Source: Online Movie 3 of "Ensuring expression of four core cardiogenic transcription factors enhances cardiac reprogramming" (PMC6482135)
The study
The authors use retroviruses to make mouse embryonic fibroblasts express sets of cardiac transcription factors (Gata4, Hand2, Mef2c, Tbx5), and test which sets give cells with features of heart muscle, including sarcomere proteins, sarcomere structure, calcium activity and contraction.

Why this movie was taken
It is one of four calcium-reporter movies; Movies 1 and 2 show cells given three factors (GMT), Movies 3 and 4 cells given all four (GHMT). This one is GHMT, two to three weeks after transduction. The fibroblasts come from αMHC-Cre: Rosa26-GCaMP3 mice, so a cell makes the calcium sensor GCaMP3 (green, brighter when calcium rises) only after the cardiac αMHC promoter has been active in it; other cells may be present but unlabelled. Single panel, live cells, green channel only, 30 frames. The paper counted calcium activity in 20X epifluorescence fields; the objective for this movie, frame interval and scale are not given.

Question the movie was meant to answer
Does the calcium signal in GCaMP3-expressing cells change over time without stimulation, and if so in which cells and how?

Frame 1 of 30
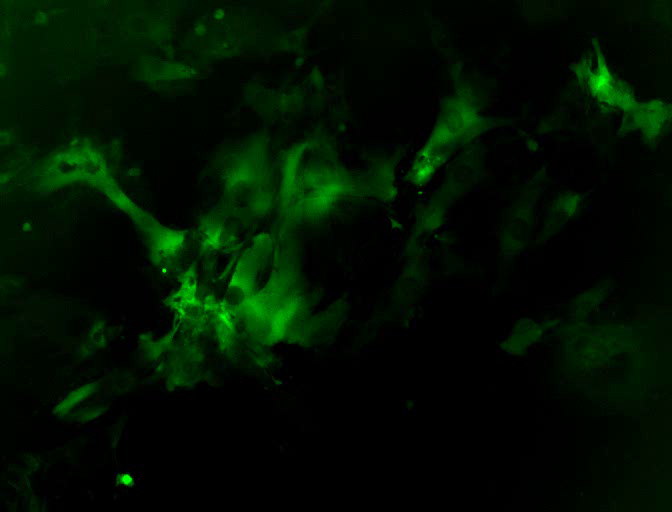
These are mouse embryonic fibroblasts two to three weeks after receiving Gata4, Hand2, Mef2c and Tbx5, which push them toward a cardiac gene programme. Once the αMHC promoter drives Cre, recombination permanently switches on GCaMP3, so a labelled cell has had that promoter active at some point but need not be a working myocyte. In mature cardiomyocytes, depolarisation opens L-type calcium channels, the entering calcium triggers ryanodine receptors to release more from the sarcoplasmic reticulum, and SERCA and the sodium-calcium exchanger then clear it. The movie asks whether any of these partly converted cells raise and lower calcium unprompted, and whether neighbours do so together.

At the start, the labelled cells are diverse: a long cell stretches toward a crowded central cluster, others are broad and flat, and many are dim. Several show a dark oval within brighter cytoplasm, probably the nucleus, since GCaMP3 is largely kept out of it. The cluster's cells overlap or touch, so electrical coupling is possible but untested. Resting calcium cannot be read here, because brightness also reflects sensor amount and cell thickness; small, round, intense bodies may be dying cells or debris. Only changes within the same cell will reveal calcium activity.

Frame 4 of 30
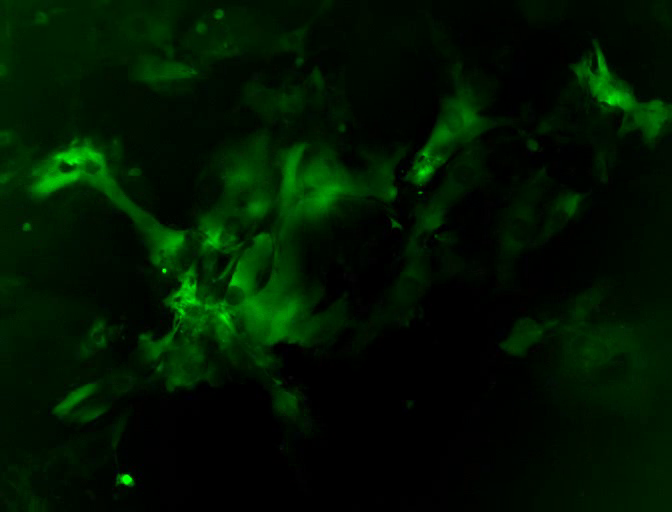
Individual cells are raising and lowering cytosolic calcium without stimulation, each on its own schedule. A small part of the central cluster flares first, in frames 2 and 3, and is back near its starting level by frame 4, while a cell at the field edge, below the cluster, is bright for only one frame. Another cell just below the cluster, almost invisible at rest, then lights up at its far end in frame 3; a frame later that end has cleared and the stretch nearer the cluster is lit instead. GCaMP3 must already have been present in it, so darkness does not mean a cell is unlabelled.

Calcium also varies within cells. In the long cell's far end, one side of the dark ovals brightens in a single step in frame 3, and the arm on the other side surges a frame later, while the stalk hardly changes. The bright focus in the upper-right cell also shifts along its body. Such local signals probably reflect store release through IP3 or ryanodine receptors spreading from one site, rather than the near-uniform transient of a mature cardiomyocyte. Fibroblasts can also produce calcium waves, so this alone does not show cardiac excitation. Neighbours do not fire together, and no contraction is evident.

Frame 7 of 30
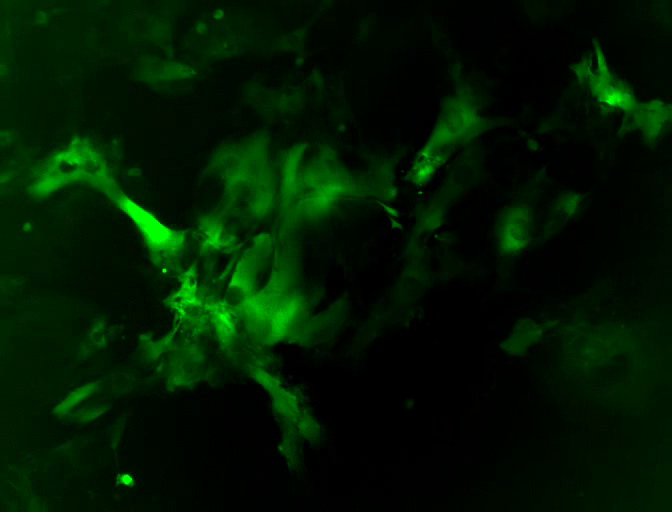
The cell just below the cluster can clear its calcium and fire again: its signal falls almost to nothing, stays low for two frames, then returns along most of its length in one. It must have refilled its stores or let calcium in again, so this is reversible signalling rather than the lasting overload of a dying cell. Two rises do not yet establish a rhythm.

The long cell's stalk now shows the strongest rise, appearing within one frame and ending sharply at both sides, partway toward the far end and just short of the cluster. The far end itself peaked a frame earlier and has dimmed. The stalk holds a faint dark oval of its own, probably a nucleus, so it may be a separate cell overlapping the long one; a wave caught midway is the alternative. A nearly dark cell right of the cluster starts weakly on one side, then brightens around its nucleus a frame later, which suggests internal spread. In the upper cluster a broad cell also rises around its nucleus over frames 5 and 6 and then begins to fade. The stalk and lower cell rise in the same frame, but the cells between them show no matching surge, so coupling is not shown.

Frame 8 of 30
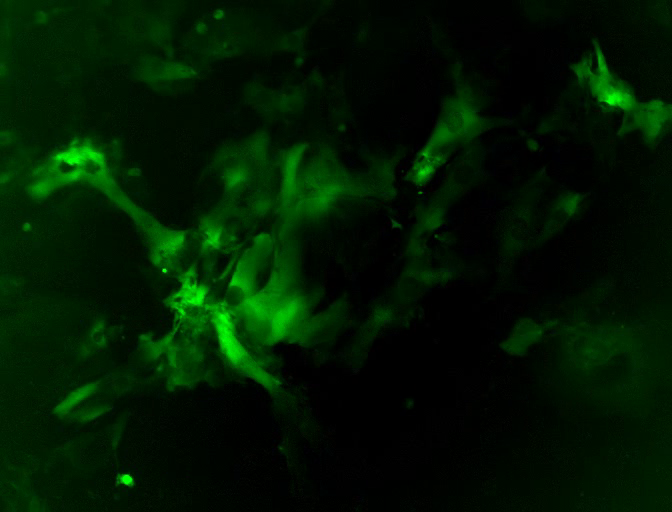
Calcium is moving along cells rather than rising throughout them at once. In the cell below the cluster, the far end lit in the last frame has gone almost dark while the whole stretch nearest the cluster now flares, its tail tapering into the dimmed end. This looks like a wave travelling toward the cluster, and the earlier transient, which also faded at the far end first, fits that direction. However, the innermost stretch had already risen weakly in frame 7, before the middle between it and the outer body, so release may also start at the cluster end, or two overlapping cells may be firing. A process just beyond that inner end begins to brighten too.

The long cell's stalk loses its surge within one frame as the region around the far end's dark ovals brightens. Stalk then far end would suit an outward wave, but the far end also rose alone in frame 6, so it can fire without the stalk. Probably each released pulse is quickly pumped back into stores or out of the cell. The cell right of the cluster also clears almost completely, while its close neighbour barely changes. Cells do not look driven by one shared wave, and no contraction accompanies these signals.

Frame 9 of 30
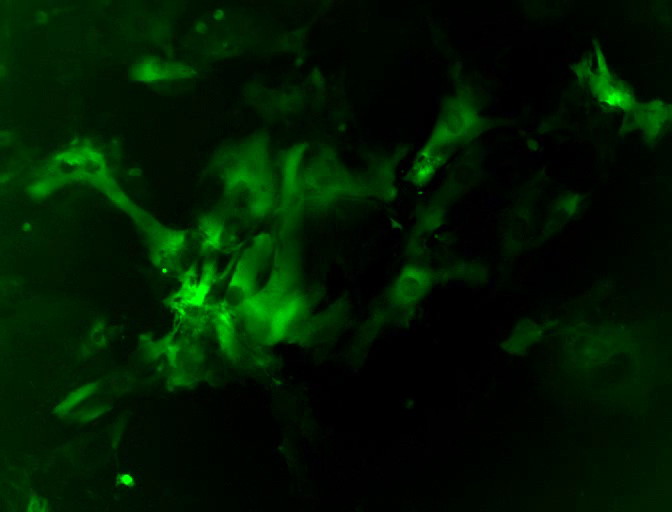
Calcium signals that began locally are now spreading through cells as others clear. In the upper cluster, a small focus becomes a broad rise surrounding a dark nucleus, the clearest case so far of a local release recruiting the rest of a cell, probably by calcium-triggered opening of neighbouring store channels. The adjacent broad cell loses its focus at the same time, so the two remain out of step.

The cell below the cluster clears most of its flare within one frame, leaving a remnant nearest the cluster, while processes just beyond that end brighten. This fits the wave continuing inward or passing to a contacting cell, but one succession in a tangle of overlapping cells cannot show coupling. Right of the cluster, a cell brightens around its nucleus and along a side process. Distant cells at the upper left and lower-left edge also rise, while the long cell's far end dims. Activity is widespread but not synchronous, without visible contraction.

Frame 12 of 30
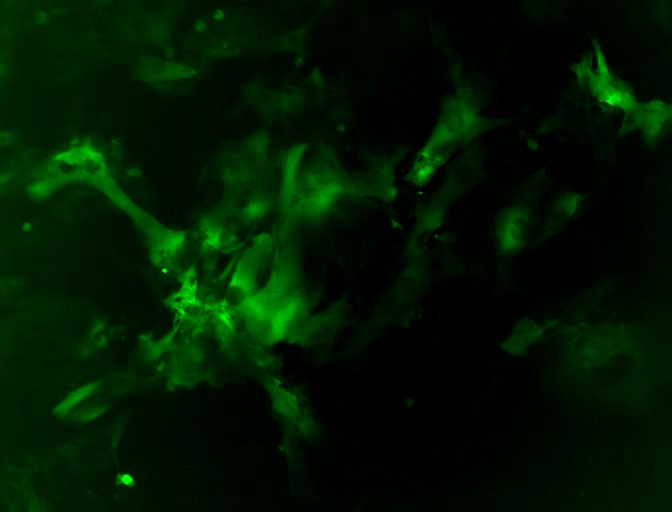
The cell below the cluster fires a third time, again far end first: its tip brightens in frame 11, then the outer body in frame 12 as the tip dims. This time the stretch nearest the cluster, which flared strongly in frame 8, stays at rest. Its rises are now about four frames apart, so it is probably oscillating, its stores refilling until release starts again at the same site, but not every pulse need reach its inner end.

The long cell's stalk also brightens again in frame 11, weakly, followed by the region around its dark ovals. Before that, the process beyond the lower cell's inner end lit in order away from it, its near end in frame 8, its middle in 9 and its upper end in 10, and then cleared. I earlier took inward and outward travel as evidence against one shared wave, but a wave crossing the cluster would look like this. Gap-junction or ATP relay is possible; independent oscillators with similar periods are too.

Other cells keep separate timing. The perinuclear rise right of the cluster clears in one frame, the upper cluster's perinuclear rise fades over about three to a small focus, its neighbour flares around its nucleus in frame 10, and a cell farther right lights up on one side.

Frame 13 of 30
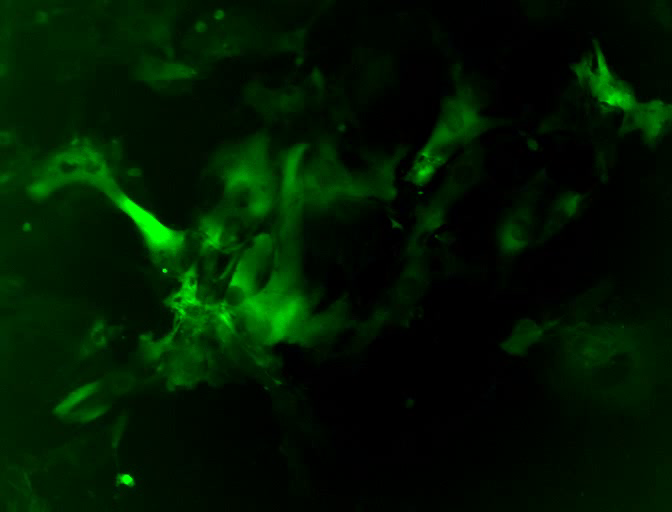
The long cell's stalk fires strongly just two frames after its weaker rise, so it is not keeping the lower cell's roughly four-frame rhythm. The surge again stops sharply short of the dark ovals, where calcium has just fallen, and its borders at both ends lie where they did in frame 7. A travelling wave would hardly be caught twice at the same place, so a fixed boundary, most simply a separate overlapping cell around the stalk's own dark oval, now fits better.

The lower cell clears almost completely without the strong cluster-end flare of its previous cycle, so this pulse died out partway along it. The process between it and the stalk shows no matching surge. The stalk now follows it by one frame rather than about four, which weakens my suggestion of a wave crossing the cluster and favours independent oscillators, although a fast relay could fall between frames.

In the upper cluster, the small focus again expands around a dark nucleus, about four frames after its last expansion, suggesting a preferred release site that recruits the rest of the cell. Its broad neighbour again dims at the same time, so the pair remain out of step. No contraction is evident.

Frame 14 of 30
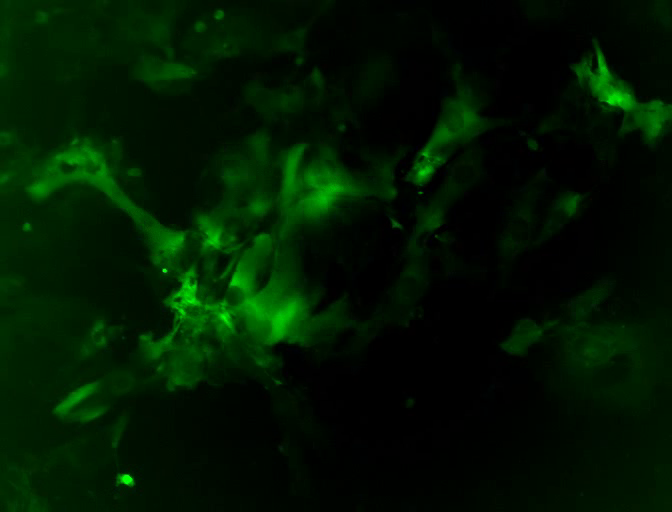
The cells are clearing calcium quickly from several sites while new rises begin elsewhere. The long cell's stalk loses its strong surge within one frame, and the far end around its dark ovals hardly responds. A surge that fills the stalk to a fixed border and leaves the far end unmoved is what a separate overlapping cell switching off would give, though a wave that faded or passed between frames cannot be excluded.

In the upper cluster, the perinuclear rise collapses back to its small focus in one frame, faster than its previous decline of about three, while its broad neighbour flares again. The pair have therefore swapped states. Their alternation could mean that one influences the other, but more likely each runs its own cycle, and such brief events may be undersampled.

Right of the cluster, one cell also finishes clearing around its nucleus while its close neighbour stays nearly unchanged. Clearance, like release, is local to individual cells, with no visible contraction.

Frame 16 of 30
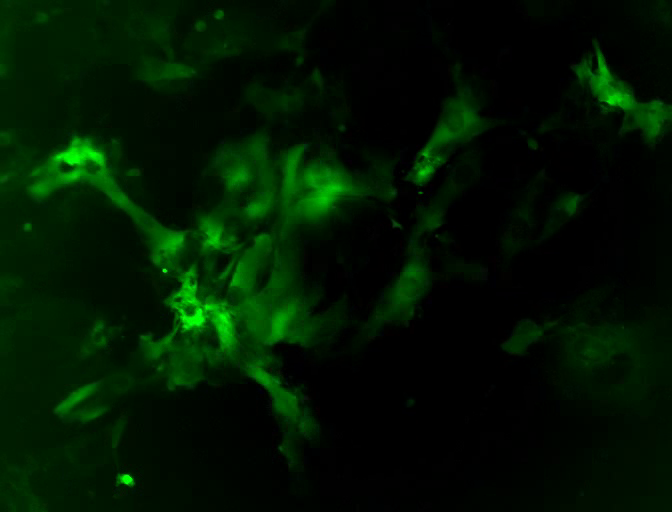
The cell just below the cluster fires a fourth time, about four frames after its third. Its tip brightens faintly in frame 15, then its outer body rises in frame 16, so the same end leads again. This strengthens the case for an oscillator with a preferred release site, probably paced by store refilling. Unlike the third pulse, this one is accompanied by a strong rise in the stretch nearest the cluster, while the part between is still low, so that end may have a release site of its own or belong to an overlapping cell. A small cell or process around a dark centre in the cluster flares in the same frame; a fast relay or coincidence could explain that.

The long cell's far end surges around its dark ovals without a matching stalk flare, three frames after the stalk's last strong one. This shows that the far end can release calcium without the stalk, or belongs to another cell.

In the upper cluster, the perinuclear rise returns in frame 15 and shrinks to foci by frame 16, only two frames after its last peak, so its timing is irregular. The cell right of the cluster also fires again around its nucleus, while a broad cell in the lower cluster dims. No contraction is evident.

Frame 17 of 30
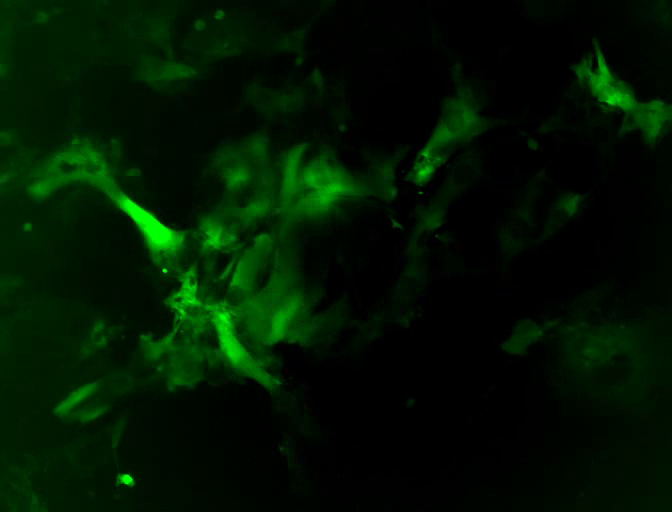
The lower cell's calcium again ends up near the cluster: its tip and outer body fall almost to rest within one frame while the middle fills in, joining the outer signal to the stretch nearest the cluster. This repeats the frame 8 pattern and supports a wave begun at the tip. However, the innermost part was already raised in frame 16, so two fronts, one from each end, may have met in the middle; a second release site or an overlapping cell would explain this.

In the long cell, the far end clears around its dark ovals just as the stalk fires strongly, with the same sharp borders as in frames 7 and 13. Three surges filling an identical stretch argue against a moving wave and for a separate cell or a fixed domain. The stalk's strong surges are six and then four frames apart, so they do not follow the lower cell's steadier rhythm, and even similar periods would not prove coupling.

The flare around the small dark centre in the cluster and the perinuclear rise to its right both clear in one frame, without visible contraction.

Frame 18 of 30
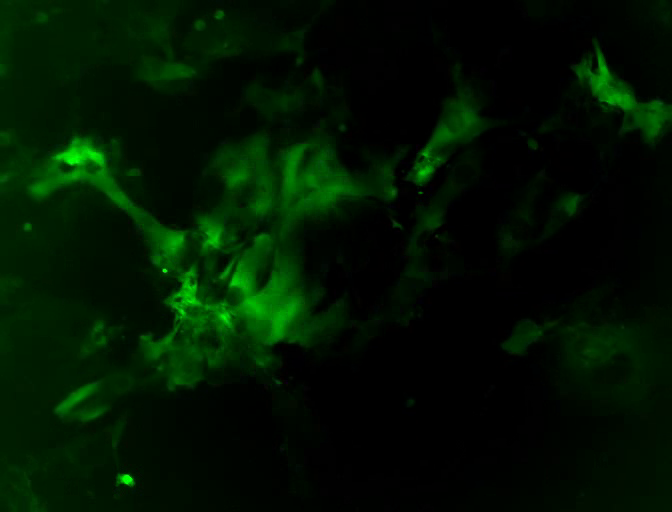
The lower cell clears its fourth pulse completely: the flare that filled the stretch nearest the cluster in frame 17 is gone within one frame, and the cell is at rest from tip to inner end, with no remnant such as frame 9 showed. Clearance therefore follows the signal closely, probably by pumping into stores and out of the cell. A broad cell touching or overlapping that end now brightens across much of its body, around a round dark area that may be its nucleus. Relay through gap junctions or ATP could link the two, but this cell stood about as high before it dipped in frames 16 and 17, so coincidence remains possible.

In the long cell, the stalk loses its surge as calcium rises strongly around the far end's dark ovals, mostly on their outer side. The far end thus peaked both before and after this stalk surge, two frames apart, which suggests separate release sites or two overlapping cells rather than a wave running in either direction. Two upper-cluster cells dim, the broad one and the one nearest the stalk, and no contraction is evident.

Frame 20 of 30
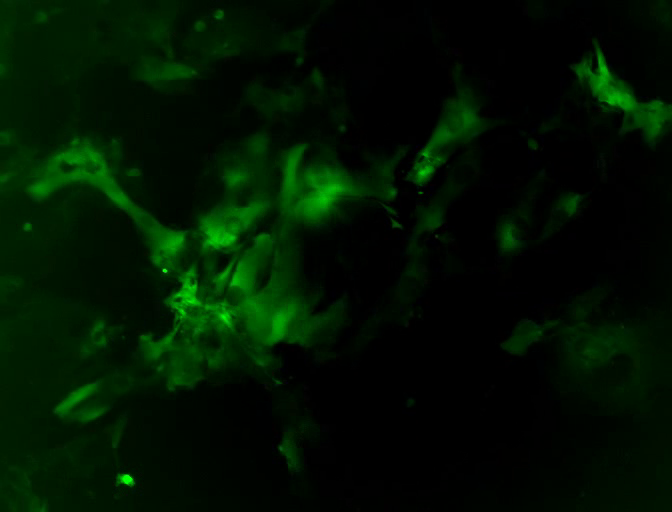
The lower cell is starting a fifth rise at its usual site: it stays nearly dark in frame 19, then its outer tip alone brightens in frame 20. The tip led about five frames ago, against four before, so the oscillator keeps its release site but its period is only approximate.

The long cell's far end clears within one frame, and no stalk surge follows, which again favours separate release sites or two cells. The broad cell at the lower cell's inner end holds its calcium through frame 19 and then loses most of the rise in frame 20.

In the upper cluster, a third cell, the one nearest the stalk, now shows itself: a small focus spreads around its nucleus over two frames, probably local release recruiting the rest of the cell. The upper-cluster cell that earlier alternated with its broad neighbour fades slightly, so this is not the same swap of states. The broad neighbour brightens beside its nucleus, and a cell farther right rises on one side, as in frame 12. These rises overlap in time, but coupling remains untested, and no contraction is evident.

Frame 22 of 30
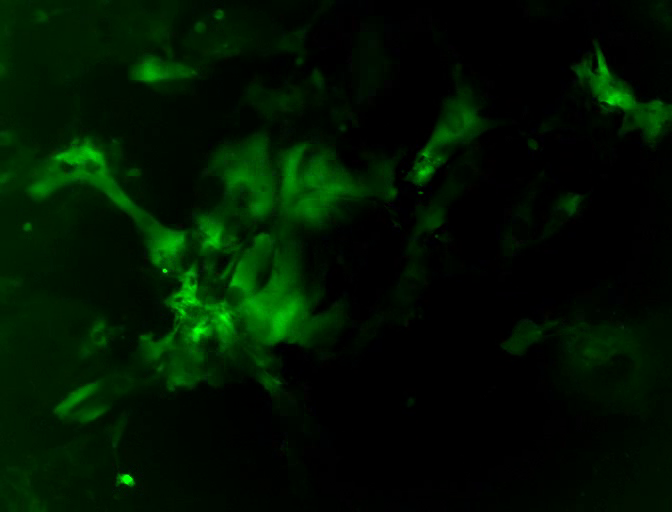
The lower cell's fifth pulse dies partway. The tip lit in frame 20, the outer body in frame 21 as the tip dims, and in frame 22 only a weak remnant is left at the inner edge of that outer body, with at most a slight rise in the stretch nearest the cluster. Release therefore starts at the tip and travels inward with rapid clearance behind it, but it fails to fill the inner stretch, as in the first and third pulses; the second and fourth filled it. Alternate pulses may be failing because the inner stores have not refilled, or because the inner stretch belongs to another cell. A patch of the cluster beside the inner end flares in frame 22, too late and too weak a link to show relay, and the broad cell there already rises in frame 21.

In the upper cluster, the cell nearest the stalk collapses to a focus in frame 21, and a frame later the next cell up rises around its nucleus, so activity moves between cells without a fixed partner. The long cell's far end rises again, mainly in frame 21, without a stalk surge, favouring its own release site. The cell farther right spreads calcium around its nucleus, then clears. No contraction is evident.

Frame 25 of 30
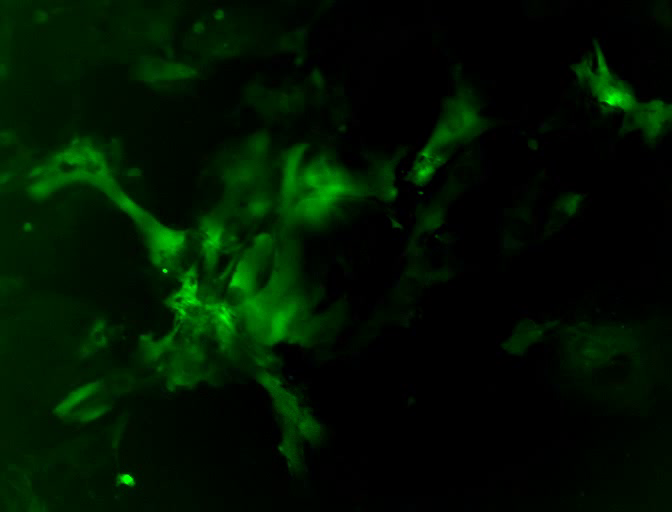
The lower cell begins a sixth rise on its usual schedule: almost dark in frame 23, it shows only a faint spot at its tip in frame 24, then most of its outer body fills in frame 25. After five similar starts, this makes a tip-sited oscillator with a period of four to five frames the best reading, probably timed by store refilling.

Other cells cycle faster. An upper-cluster cell rises around its nucleus in frames 22 and 24 and falls back to a focus in 23 and 25, near the sampling limit, so its true rate may be higher. Its broad neighbour brightens in frame 23 but stays raised, which weakens the alternation I described. The third cell there, nearest the stalk, flares at a focus in frame 23 only.

The long cell's far end also peaks in frame 24, about three frames after its last rise, and its stalk rises modestly in 25, mostly toward the cluster and without its usual strong surge. The process beside the stalk begins to brighten in the same frame from its upper end, while the broad cell at the lower cell's inner end dims. These events overlap, but a relay remains unproven. No contraction is evident.

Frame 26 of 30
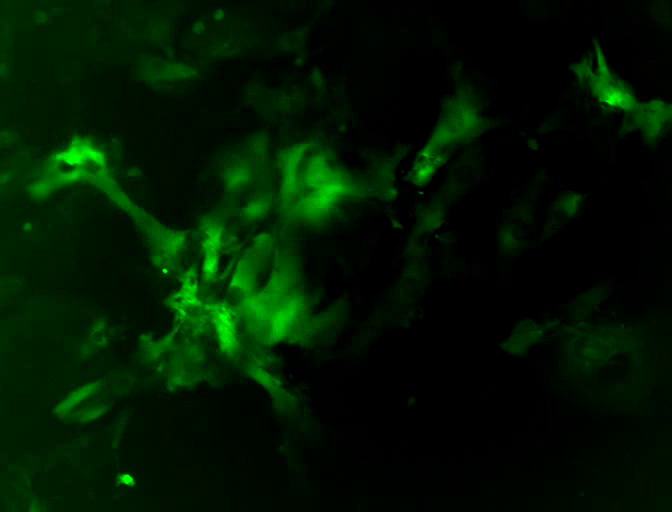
The lower cell's sixth pulse does reach its inner end. Its tip clears within one frame and its outer body is clearing, while calcium rises at the inner edge of that outer body and, at the same time, in the stretch nearest the cluster that flared in frames 8 and 17. The part between is still low, as it was in frame 16, so the inner stretch probably has its own release site or belongs to an overlapping cell, triggered by or merely coinciding with the inward wave. Strong inner flares have now accompanied every second pulse, which suggests that the inner stretch needs longer to recover than the tip.

The process beside the stalk flares too. It began at its upper end in frame 25, before the lower cell's inner stretch rose strongly, so it is spreading toward the lower cell, opposite to its course in frames 8 to 10, and was probably not set off by it.

The stalk dims as the long cell's far end surges around its dark ovals, two frames after its last peak. The upper-cluster cell that rose in 22 and 24 rises only weakly; at this sampling limit, matched timing cannot show coupling. Right of the cluster, another cell rises on one side. No contraction is evident.

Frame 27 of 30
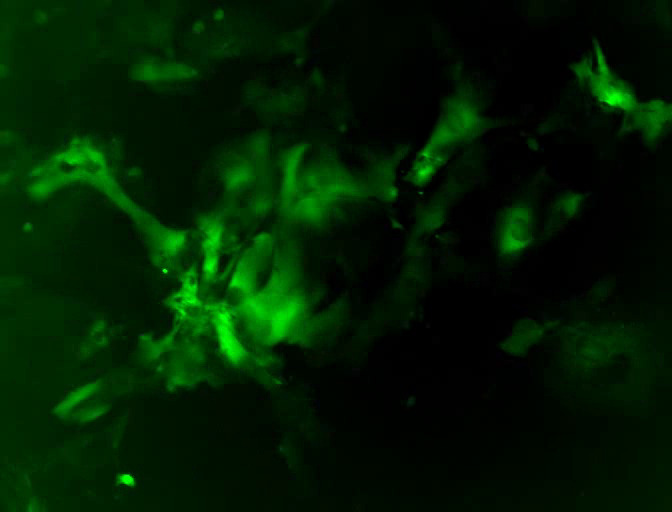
The lower cell's sixth pulse now fills the stretch nearest the cluster. Its outer body has cleared, and the middle that was low in frame 26 has caught up, so the inner stretch is lit from end to end, exactly as in frames 8 and 17. This completes the third full pulse: outer end first, then the inner end, and the middle last. A front from each end meeting in the middle fits this better than one inward wave, whether the inner stretch is a second release domain or an overlapping cell.

The process beside the stalk stays high. Its part closest to the lower cell barely brightens, so nothing here shows a relay between them.

The long cell's far end falls again around its dark ovals. Small gains elsewhere, as in the stalk, match a rise in haze across the field and need not be calcium. In the upper cluster, the broad cell loses much of its calcium. Right of the cluster, a cell that rose on one side a frame ago flares around its nucleus, repeating the spread seen in frames 6 to 7 and 20 to 21, while its close neighbour barely changes; this again favours cell-autonomous release from a fixed site. No contraction is evident.

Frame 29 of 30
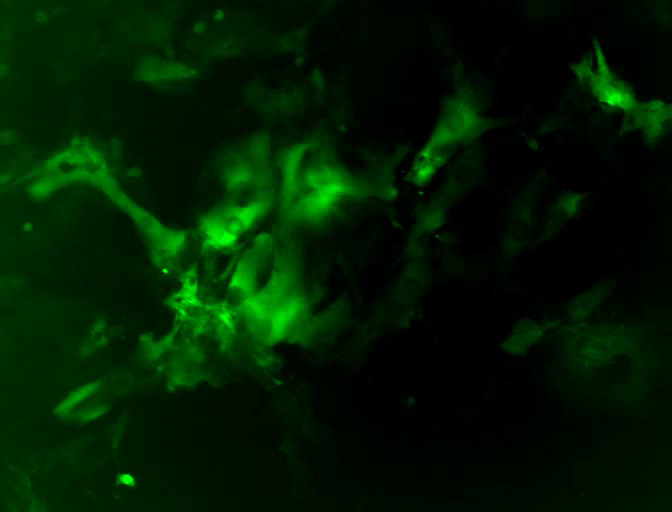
Calcium now moves through the cluster as a succession of local rises. The lower cell's inner stretch, filled in frame 27, clears within one frame, ending its sixth pulse. The process beside the stalk also loses calcium, but the upper-cluster cell at its upper end keeps a bright patch there, and a frame later flares strongly around its nucleus. The process may be an arm of this cell, carrying a wave into its body, or may have relayed to it; a fresh, independent release also fits.

The broad upper-cluster cell rises in the same frame, while the cell that once alternated with it hardly changes, so I no longer favour that alternation as a stable relationship. The long cell's far end surges in frame 28 and falls in 29, keeping its two-frame rhythm, which the upper-cluster cell that rose in 22 and 24 has now lost; this favours separate oscillators. The stalk rises only modestly in 29.

The lower cell stays nearly dark with no clear tip rise. Four frames after its tip was last bright, this is within its usual interval. The perinuclear flare right of the cluster clears in one frame while its neighbour barely changes. No contraction is evident.

